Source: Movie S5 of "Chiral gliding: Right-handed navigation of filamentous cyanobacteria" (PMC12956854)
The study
The authors film filaments of the cyanobacterium Lyngbya lagerheimii, each a chain of single cells that glides along surfaces, in different physical surroundings (under water, in droplets on agar, on agar in air). They ask how the surroundings affect the filaments' shape, speed and path, and compare experiments with simulations.

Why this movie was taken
It tests what happens mechanically at a droplet's edge. Filaments were enclosed in a droplet on soft agar (0.5% according to the figure), a set-up chosen so that they could not leave. One panel shows the whole droplet from above; the thin lines inside it are filaments. Greyscale transmitted light, probably phase contrast on an inverted microscope as for the other droplet experiments; no fluorescent marker, and no treatment or mutant is mentioned. The droplet's exact contents, frame interval and scale are not given for this movie; the two frames checked show no clock or scale bar. About half of the file's frames are repeats.

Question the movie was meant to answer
How do the filaments move and what shapes do they take inside the droplet and at its edge, and does any change of shape favour one side?

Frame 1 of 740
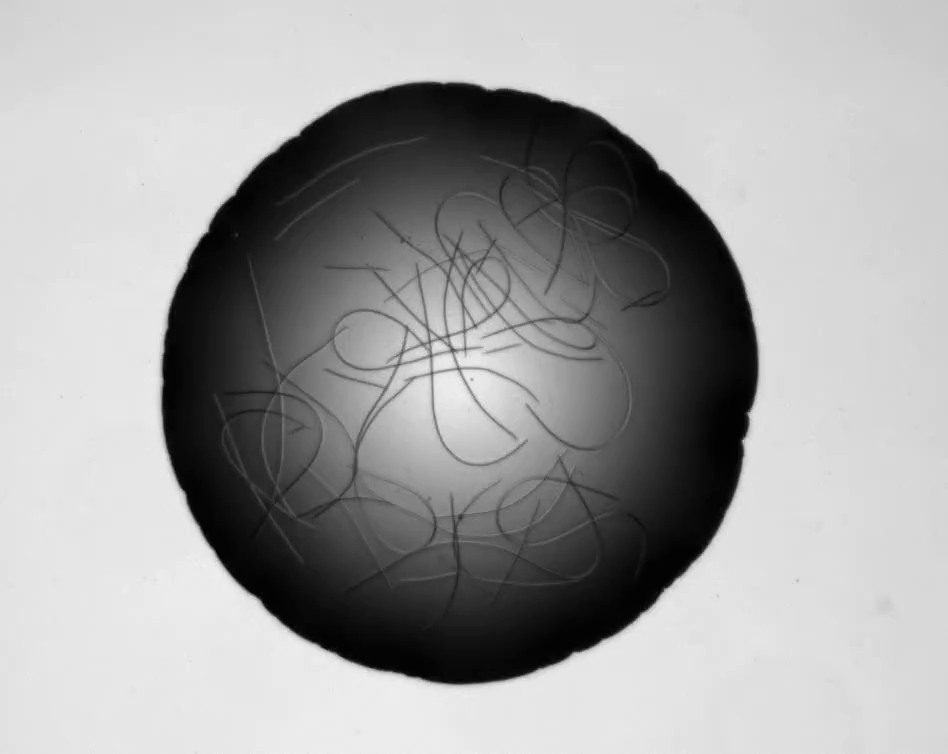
Each thin line is a Lyngbya filament, a single file of cells joined end to end that moves as one flexible rod. In related gliding cyanobacteria, filaments move along their long axis while secreting slime, and can reverse when the cells switch direction together. Whether surface motor proteins, type IV pili or slime extrusion supplies the thrust is still debated, and nothing here can separate them. Because propulsion is spread along the chain, a filament whose leading end is blocked can be compressed by the cells pushing behind it and may buckle. The droplet sets up that test: at its edge, surface tension probably pulls back any tip that tries to push out onto the agar. The question is whether filaments then stop, reverse or bend, and whether they bend to one side.

At the start, several dozen filaments lie inside the droplet and none extends onto the agar. Short ones are nearly straight, while many longer ones curve into arcs, hooks and open loops, so they already bend readily well away from the edge. They cross one another freely, with no ordered bundle and no ring lining the boundary, although the droplet's lens-like dark rim could hide filaments there. A single frame cannot show direction of travel or handedness.

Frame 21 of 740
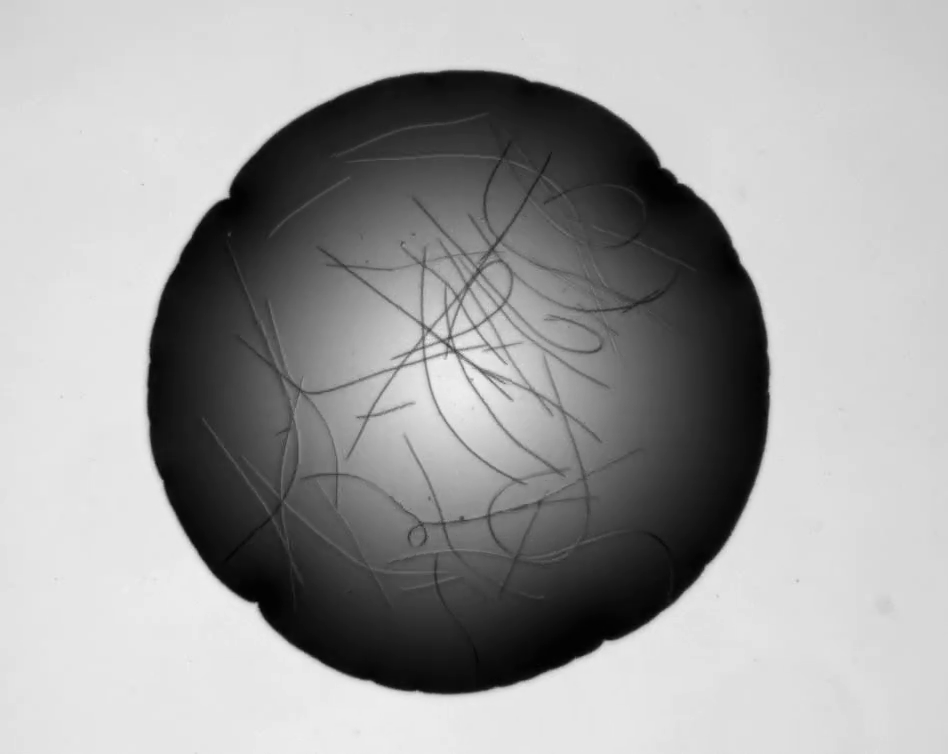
The filaments are gliding lengthwise, each body largely following its own track, so the tangle rearranges without the cells drifting together. Several wide loops on the left and near the centre have opened into gentler arcs or nearly straight lines, which suggests that much of the earlier curvature was path shape or elastic bending that relaxes as the chain moves on.

One long contour in the lower half does the opposite: a kink appears, deepens into a hairpin and closes into a tiny loop. Its arms were probably pushing toward each other, with stored twist perhaps turning the buckle into a loop, though a second filament overlapping there cannot be excluded. This happens away from the edge, so the boundary is not the direct cause.

Another filament glides into the lower rim and becomes bowed, but none crosses. The droplet widens slightly while notches deepen, probably because its contact line spreads between pinned points. One loop cannot establish a preferred side.

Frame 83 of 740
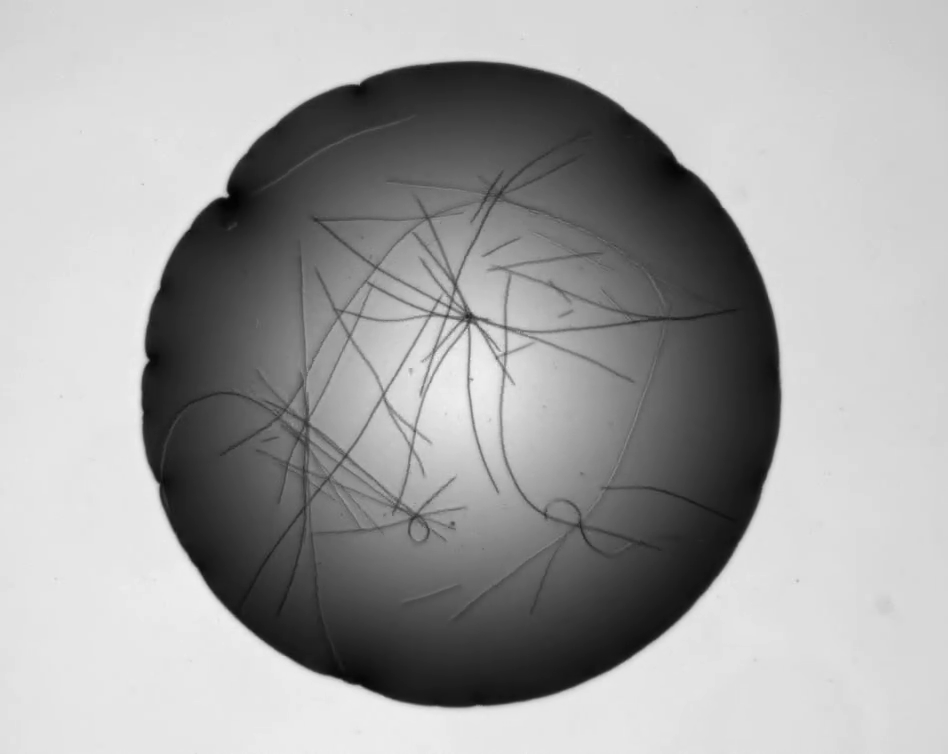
The filaments are no longer merely sliding past one another: their crossings have gathered into hubs. By mid-interval many contours in the centre run through a single point that tightens into a starburst, and smaller fans form near the upper side and around the tiny loop. Wide loops above the centre shrink as the upper fan appears, so loops probably cinch around neighbours as their ends glide on, though slime adhesion could also hold them. The tiny loop stays in place while its surroundings rearrange, which favours a real, trapped loop over a chance overlap.

At the rim, a filament on the lower right stays bowed along the boundary, then withdraws, leaving a new loop and S-bend further inside. Another on the left pushes to the edge and is bent into a broad arc along it. A third, on the right, reaches the edge and then retreats, probably by reversing. None escapes. The droplet spreads slightly and several lower notches smooth out, consistent with pinned contact points releasing. Handedness remains unresolved.

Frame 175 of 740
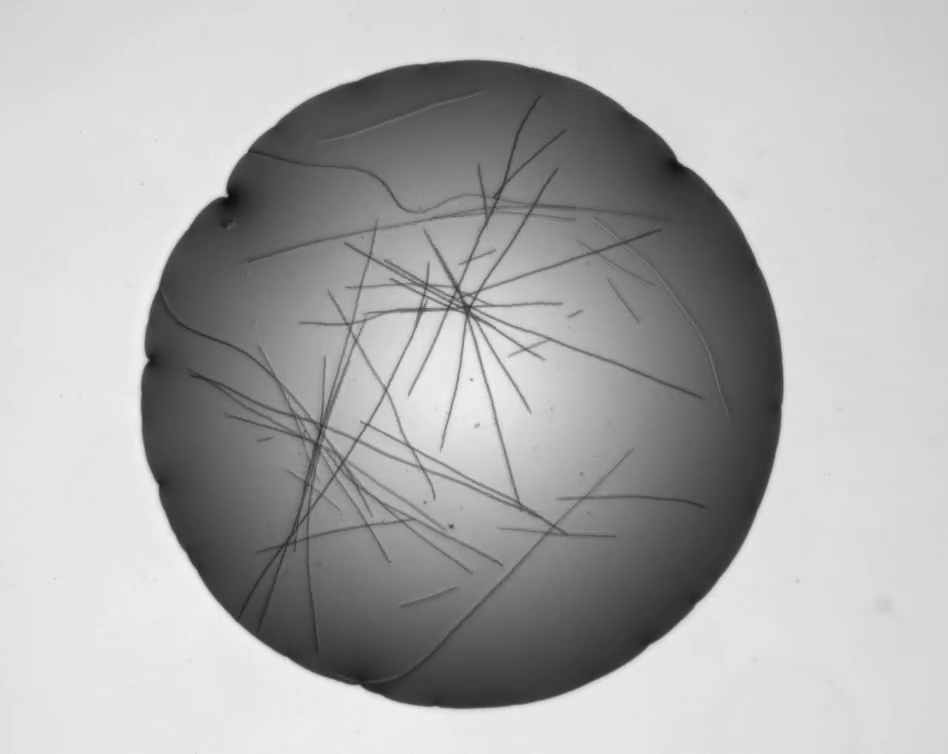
The droplet edge is steering filaments rather than trapping them: each chain that meets it bends along the boundary, and most then glide back inside. The chain bearing the double bend at lower right extends to the rim, curls along it, then pulls away. Two others do the same near the top and upper right, and by the end the former wide arc on the right has slid down into the lower rim, straightening behind its curved tip. Bends turn both left and right of the chain's heading, so this handful shows no obvious preferred side. Withdrawal along the body axis suggests reversal, perhaps helped by elastic recoil. At the left and upper-left edge, chains show S-bends, probably compressive buckles.

The tiny loop persists for most of the interval, then opens, and its local fan disperses, supporting its proposed role as a tether. The central hub outlasts this change while its arms lengthen and shorten, so filaments can slide through a held crossing. A second hub tightens on the left.

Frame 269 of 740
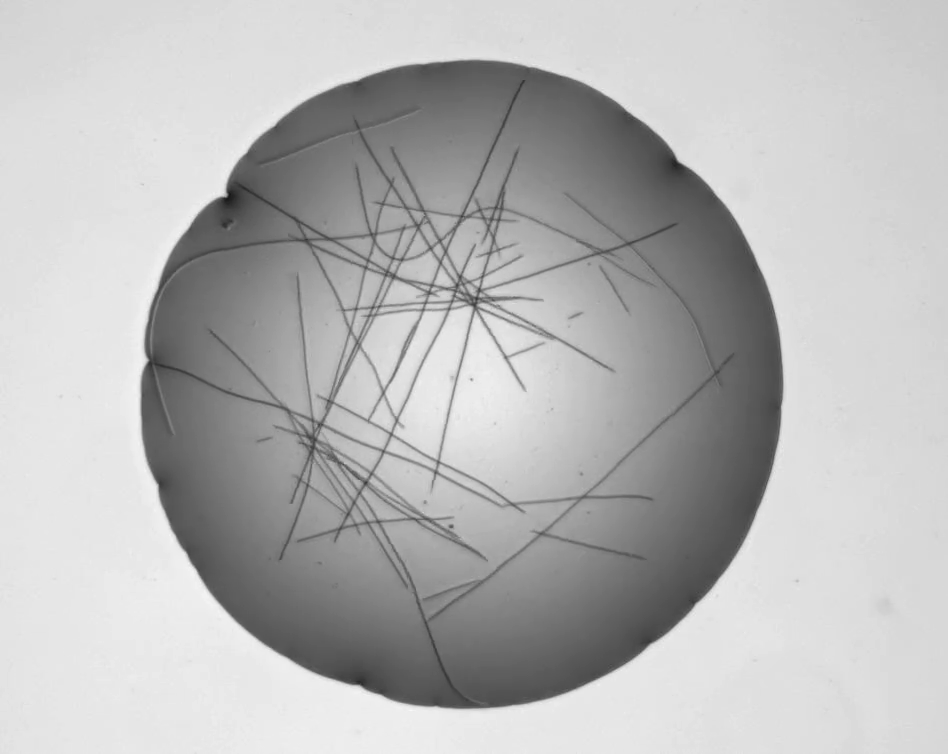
The chain at the upper-left rim is buckling and unbuckling in step with edge contact, good evidence that the rim compresses a filament whose rear keeps pushing. While its tip is held at the rim, the shallow S deepens into a tight one; when the tip backs off the S flattens, and when the tip returns it deepens again. The chain then backs off further and meets the rim at new places along the upper side. Its inner part keeps a U-shaped bend above the central hub, so that bend probably began as an edge buckle and is now held among its neighbours.

Other filaments shuttle: at the left, top and right edges they push to the rim, bend, slide back and return along nearly the same track, which probably reflects repeated reversals coordinated along the chain. None escapes onto the agar.

Most clear bends at the left, right, lower-left and bottom rims turn left of the filament's heading, but each chain arrives obliquely, already angled that way. The earlier right turn at the bottom fits the same rule, so approach angle can explain these turns without intrinsic handedness. The left-hand filament finally follows the rim past a notch, while another keeps its end there, probably stalled. Both hubs persist while their arms slide in and out.

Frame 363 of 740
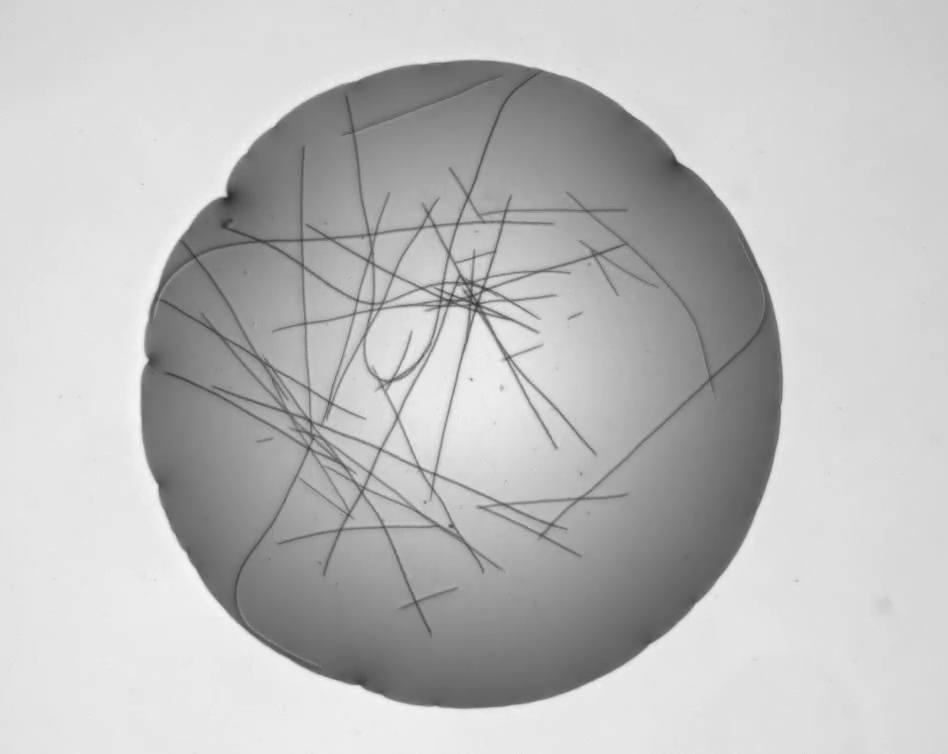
The rim is compressing filaments that meet it, and their bends come and go with contact. The chain carrying the U-bend keeps pressing its outer end on the top rim: the U deepens while that end touches, becomes shallower when it briefly backs off, then deepens strongly at the next contact. The edge is therefore probably the block, and the central hub holds the chain's inner part while its cells feed length into the bend. A later retreat leaves the U deep, so neighbours or slime probably also hold it. A second chain, whose end visits the upper-left rim three times, forms an S at each visit and partly straightens between visits.

Elsewhere bend direction still follows approach. At lower left, a chain emerging from the left hub turns left of its heading along the boundary, and the right-edge chain also curls left; both stay pressed there to the end. The top chain, nearer head-on but tilted slightly rightward, bends right. These few cases cannot exclude a weak bias.

The left-hand chain slides back round its arc, and the bottom chain withdraws and returns more than once, supporting reversal. The chain at the left notch backs off and returns almost to it, so it had stalled rather than stuck. The left hub loosens as its crossings spread, but the central hub persists.

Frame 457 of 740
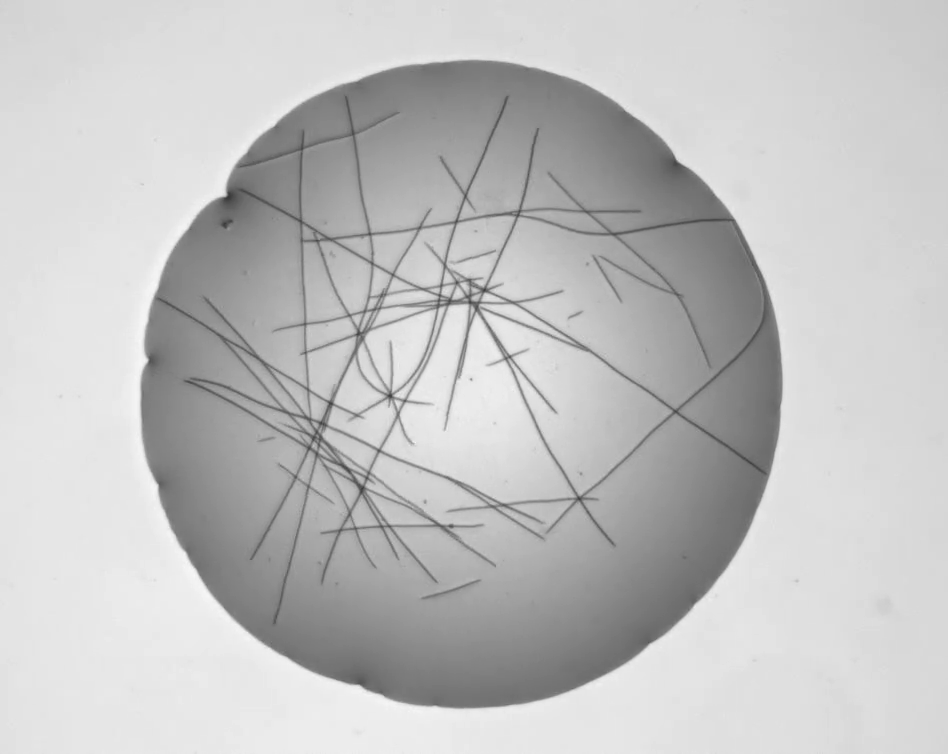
Filaments are reversing out of the rim and springing straight, so the edge bends here are reversible. The lower-left chain stays curled along the boundary for most of the interval, then quickly pulls back inside, leaving a nearly straight body. The top chain withdraws and loses its bend, then shuttles: it returns to the rim twice, nearly straight, and backs off each time.

The former left-hand arc shows the opposite phase. This chain glides right across the droplet, nearly straight until its tip meets the right rim. A shallow S-bend then appears behind the tip, as expected if trailing cells keep pushing a blocked front, repeating at another edge the buckles seen at the upper left. Another chain reaches the lower-right rim almost head-on but stays straight, perhaps because it has only just arrived. None escapes, and the S-bend, curving both ways, adds no evidence of a preferred side.

The U-bend's outer end stays pressed on the top rim for most of the interval and its bend persists. The central hub also persists, while short filaments gather at the base of the U-bend into a small new starburst. That chain is probably catching its neighbours, so curvature may help create crossings as well as result from them.

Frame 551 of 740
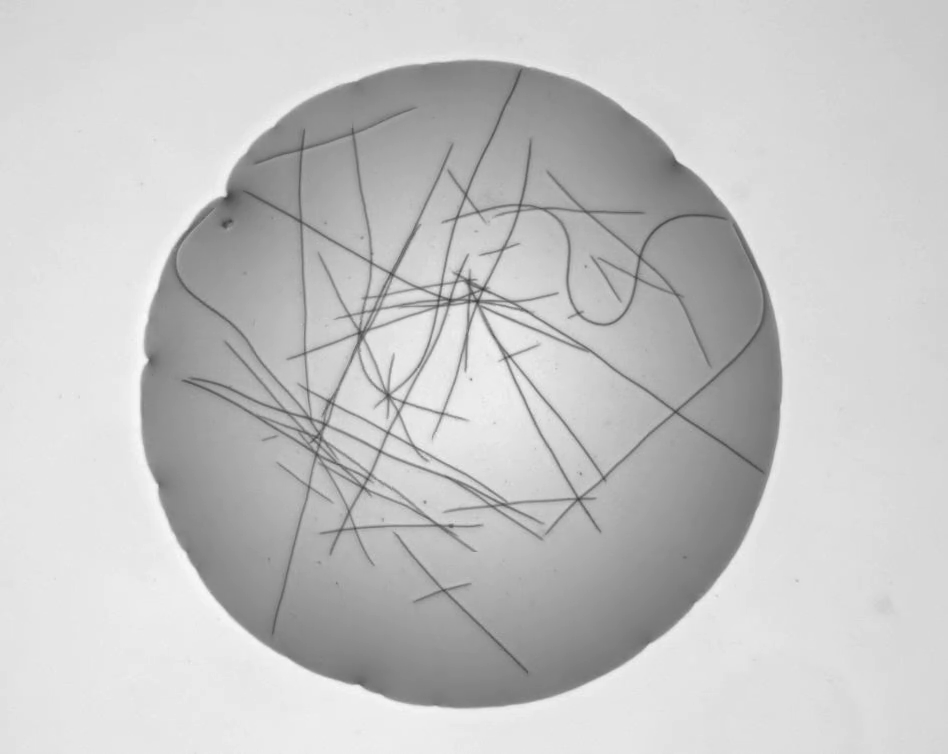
The chain blocked at the right rim is now fully buckled. Its tip stays put while its rear glides forward, and the excess length swells the shallow bend into a large, rounded S. Most of this happens early; then the tail nearly stops and the shape holds, probably because elastic bending and drag now balance thrust, or because thrust has fallen. The tip also lies beside the end of the still-curled right-edge chain, so that neighbour may help block it. The S curves both ways, showing no handedness.

At the left edge, another chain withdraws, returns and abruptly bends right of its heading along the rim. Its approach already slanted that way, so geometry still explains the turn.

Contact alone does not guarantee buckling: the lower-right chain remains straight at the rim, so my "just arrived" explanation looks weak; it is probably paused or pushing only weakly. The top chain retreats and returns, also nearly straight.

Both hubs and the U-bend's starburst persist, while a straight filament glides out toward the lower rim. None escapes.

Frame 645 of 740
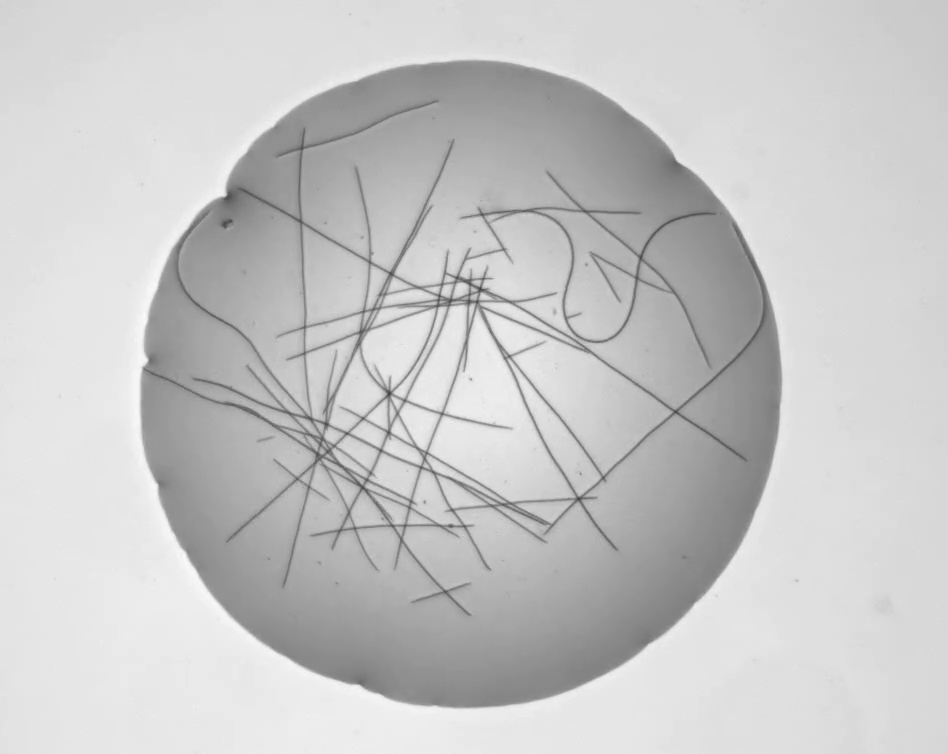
Reversals now dominate at the rim, and most of these filaments leave it without buckling. The top chain backs off, returns, then runs quickly inward. As it does, an arm slides out from the U-bend's starburst through the left hub at about the same speed, reaches the lower-left rim without bending, and starts back. The two ends almost certainly belong to one chain shuttling lengthwise across the droplet through held crossings. That supports reversal along the whole chain over simple recoil. A straight chain at lower left and the bottom chain also withdraw, and the lower-right chain finally retreats a little. Another filament glides straight out to the left notch.

The U-bend's outer end also pulls well back from the top rim, yet the bend remains, so by now its starburst, drag or slime probably holds it rather than edge contact.

The large S tells a similar story. Its tip draws slightly away from the rim, yet the bend deepens slowly as the rear creeps forward. Full contact is therefore not needed to maintain it, so my view that its shape was settled was premature. The front cells may have reversed while the rear still pushes, with drag or slime resisting straightening.

The left and right edge curls persist. No new bend shows a preferred side, and none escapes.

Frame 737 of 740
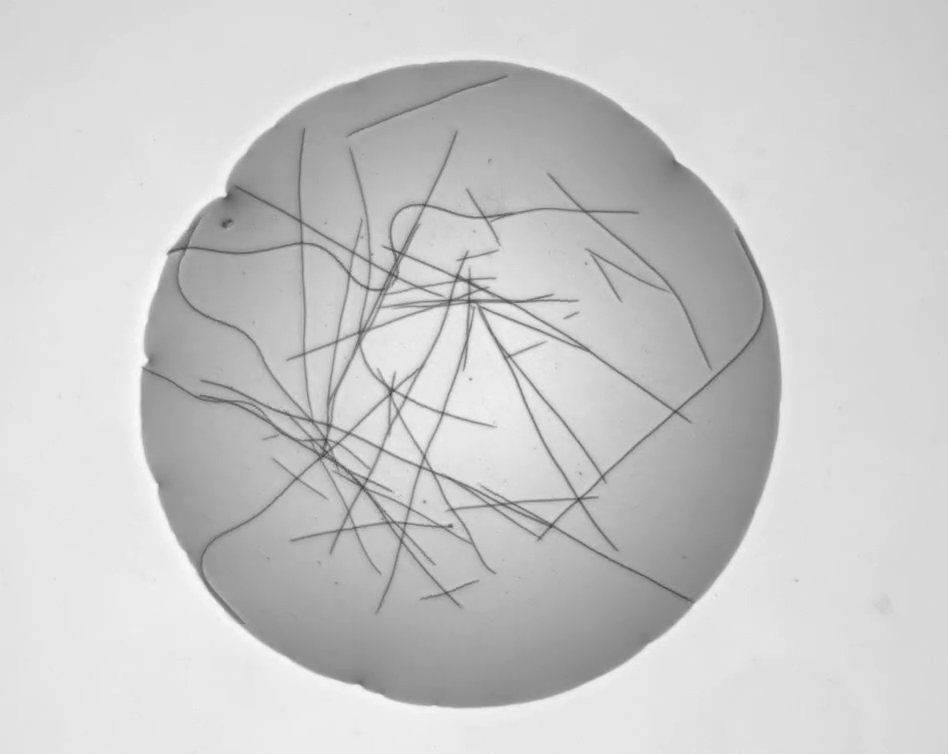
The S-shaped chain shows buckling is reversible and repeatable. It reverses, and its former rear leads back across the droplet in two quick runs separated by a near-pause. As its former tip withdraws, the remaining bend stays nearly in place and the chain slides out along it, so local drag or slime probably held that curve, and a simple elastic spring-back fits poorly. The new leading end then meets the left rim while the trailing cells keep advancing, and a fresh, tight S swells well behind the tip. This is strong support for compression of a blocked chain, this time with no neighbouring tip obviously helping. Again, it curves both ways.

The shuttling chain runs up to the top rim, pauses, reverses and slides back until its other end meets the lower-left rim about 10° from head-on. It stays straight at first contact, then buckles into a brief S, and its tip slips left of its heading along the rim. This is probably a different chain from the one that curled here before, so it adds one independent left turn, but its approach already leaned slightly that way. Another chain reaches the lower-right rim straight, so contact alone still does not ensure buckling. The central hub and right-edge curl persist, and no filament escapes.

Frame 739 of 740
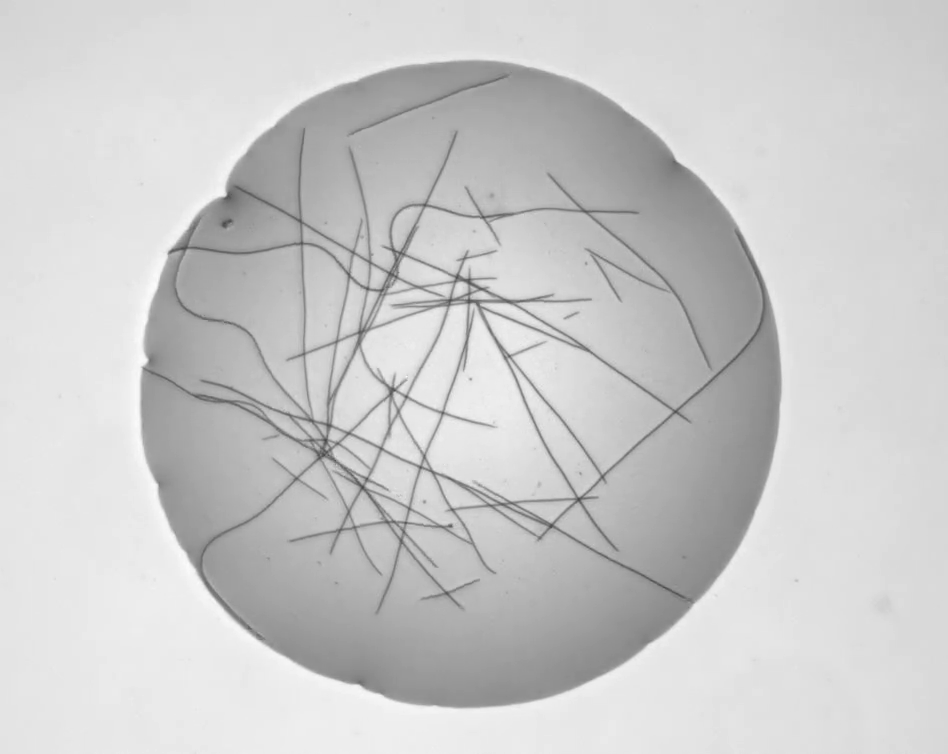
In this brief last step the chains at the rim keep pushing, and none escapes. The lower-left chain slides farther along the boundary while an arm at the U-bend's starburst shortens by a roughly similar amount. That arm is probably the chain's own rear end, so the filament seems to be gliding as a nearly inextensible rod through the left hub and the starburst, and the rim guides its tip without stopping it.

The chain curled along the left rim shows the other outcome. Its tip barely moves, while the shallow S behind it becomes rounder, probably because its trailing cells are still feeding length toward a blocked front. The large S nearby hardly changes. A filament in the central hub also slides lengthwise, so that crossing still permits gliding.

The edge therefore confines, steers and sometimes buckles these filaments. The bends seen here follow approach angle or curve both ways, so they reveal no clear preferred side, though a weak bias remains possible.

